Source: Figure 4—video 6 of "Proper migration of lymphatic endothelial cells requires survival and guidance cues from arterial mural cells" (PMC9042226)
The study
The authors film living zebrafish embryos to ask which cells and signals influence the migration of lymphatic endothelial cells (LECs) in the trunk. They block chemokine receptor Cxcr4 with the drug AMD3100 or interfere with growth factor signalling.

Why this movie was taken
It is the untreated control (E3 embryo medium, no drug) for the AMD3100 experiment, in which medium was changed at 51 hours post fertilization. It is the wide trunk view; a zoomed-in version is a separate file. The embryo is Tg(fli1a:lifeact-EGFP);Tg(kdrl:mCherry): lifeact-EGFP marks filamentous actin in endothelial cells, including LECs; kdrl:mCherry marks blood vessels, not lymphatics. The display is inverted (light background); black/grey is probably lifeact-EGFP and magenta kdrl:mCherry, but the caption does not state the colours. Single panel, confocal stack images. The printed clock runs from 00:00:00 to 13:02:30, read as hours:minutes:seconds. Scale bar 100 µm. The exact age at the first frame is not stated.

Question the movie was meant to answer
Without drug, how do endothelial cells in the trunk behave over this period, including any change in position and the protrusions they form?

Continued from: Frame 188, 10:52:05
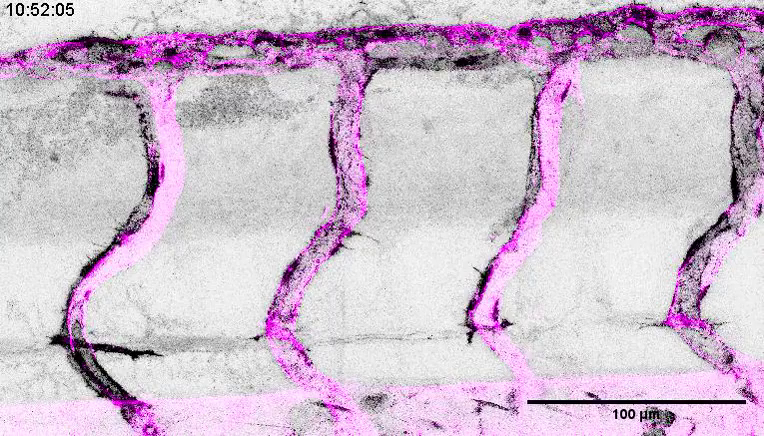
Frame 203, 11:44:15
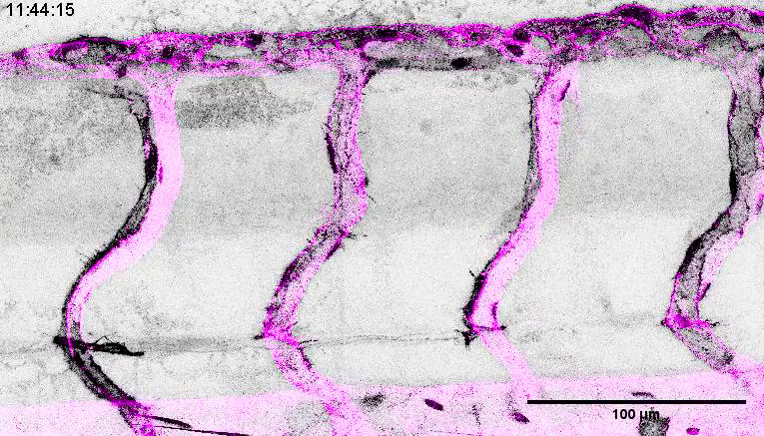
The presumed LEC has now pulled back along the myoseptum, so the retraction missing from the last interval came later. Its tip withdrew about 8 µm in the first half, leaving a thicker, blunt shaft, then barely moved as it frayed into short spikes. The gap to the neighbouring process is roughly 50 µm. Probing probably lapsed first, weakening adhesion, and contraction followed; the base has still not moved.

On the LEC's ISV, the densest lifeact-EGFP climbed another 8–10 µm, slightly faster in the second half, and now lies mostly above the stationary kdrl:mCherry spot. Below it, the strip has become a paler sheet with two actin-rich edges, as if the cell body has moved on and left a spread rear or a following cell. The curved upper end broadened late into a faint fan of filopodia reaching further from the ISV, supporting a turn beneath the anastomotic vessel, though its identity remains unproven.

The second ISV's curved filopodium has shrunk to short spikes. The spindle on its opposite wall held position, giving no sign of migration.

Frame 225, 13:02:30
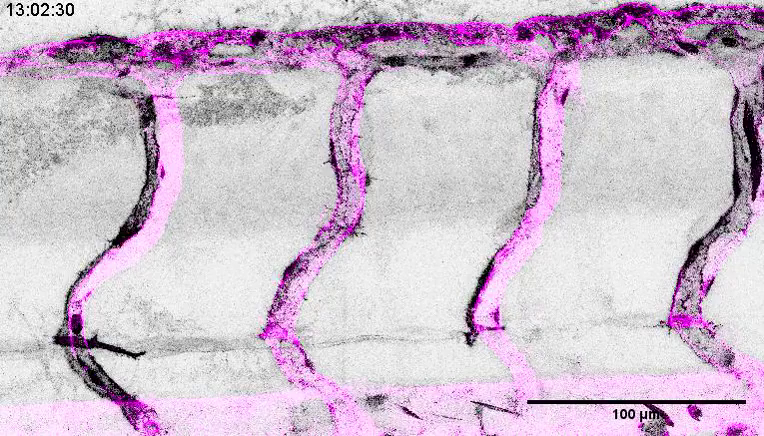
The presumed LEC's myoseptal process ends the movie short and still attached at its ISV crossing. Its tip shifted only 2–3 µm throughout the interval; in the last half hour the frayed, bristling stub sharpened into a slender, forked shaft angled ventrally, without net lengthening. Over 13 hours this process has cycled and lost more than half its length without reaching the next ISV, so active probing there has not meant migration along the myoseptum. Where the cell body lies cannot be told without a nuclear label.

On the LEC's ISV, dense lifeact-EGFP has spread another 10–15 µm dorsally, filling the strip almost to the anastomotic vessel. A second actin-rich patch thickened within the paler sheet below, which makes a following cell somewhat likelier than a spread rear. From the midpoint a thin process has crossed the ISV at the top of the strip, while the earlier arm persists more faintly, so the upper end now extends both ways beneath the anastomotic vessel. That would fit the start of a dorsal longitudinal lymphatic, which parachordal LECs are known to form [PMC10900589], but it could still be exploratory probing.

A compact body in this ISV and a long streak in the farthest one both appeared within the last 26 minutes. Labelled circulating cells passing or caught in the lumen are likelier than migrating endothelium. The second ISV's spindle faded in place, favouring local actin remodelling.

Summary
Trunk lymphatics form when lymphatic precursors leave the cardinal vein, pause along the horizontal myoseptum, then migrate along intersegmental vessels (ISVs) [PMC10900589, PMC6737902]; Cxcl12–Cxcr4 guidance is known from other work. In this untreated embryo, the presumed LEC stayed attached at one ISV crossing while its myoseptal front cycled. The front lengthened from about 60 to 70 µm by 03:02, shortened overall to about 23 µm by 09:07 despite a rebound between 06:31 and 07:23, re-extended by about 15 µm by 10:26, and ended at about two-fifths of its starting length. No stable bridge to the next ISV formed. The lifeact-EGFP image at 03:28 repeats that of 01:44, so no actin change can be read there.

Along the same ISV, a thin lifeact-EGFP-rich edge reached mid-height from the start and advanced little until 03:54. Its bristly, mostly mCherry-poor front then climbed roughly 14 µm per hour to within about 10 µm of the anastomotic vessel by 08:15, and curved beneath it by about 10:00. A dense, body-like region followed at about 9 µm per hour from 07:23 to 11:44. This dorsal advance is the main change in position: endothelium probably redistributed from the myoseptum onto the ISV, as one elongated cell or a chain. A patch on the third ISV also climbed, mainly between 03:54 and 05:39, then spread. Blood vessel layout stayed stable.

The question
The movie answers this partly. Endothelial cells without drug stay protrusive for 13 hours: branched filopodia appear and vanish between successive time points, and the myoseptal process extends and retracts without crossing to the next ISV (00:00, 03:02, 09:07, 13:02). Endothelium also advances dorsally along two ISVs, clearest on the presumed LEC's ISV at 05:39, 09:07 and 13:02. Low kdrl:mCherry, continuity with the myoseptal cell and a position beside the perfused wall make LEC identity likely there, but there is no lymphatic-specific marker and no nuclear label to count or track cells. In the matching AMD3100 embryo, a strip on an ISV wall rose only from about 25 to 50 µm above the myoseptum in 12 hours and never neared the anastomotic vessel, which fits a need for Cxcr4. One embryo per condition, starting from different stages of climb, cannot show what is typical.

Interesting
1. Extensive strips extended along the first and third ISVs, whose walls are mCherry-bright and lifeact-poor, but not clearly on the second. LECs may be choosing arterial ISVs, as other work reports. Confidence is low to moderate, because lifeact-labelled walls could hide a strip. An arterial reporter, flow direction and a lymphatic marker would test it.

2. The myoseptal process shortened as the dorsal strip grew, most clearly from 03:54 to 09:07. Competing branches of one cell, or a chain being drawn dorsally, could explain this. The coupling is loose, since the process re-extended from 06:31 to 07:23 while the strip kept climbing. Confidence is moderate for the overall timing and low for a causal link. Photoconverting the myoseptal cell, with nuclear tracking, would separate these; laser-cutting one branch would test competition.

3. Filopodial activity repeatedly swung between the myoseptal front and trailing end, for example rearward at 09:07 and forward by 10:00. Unstable polarity or a limited actin supply are possible causes. Confidence is moderate for the pattern and low for the mechanism. Faster imaging with a Rac or PI3K activity sensor, compared with and without AMD3100, would test whether chemokine signalling sets polarity.

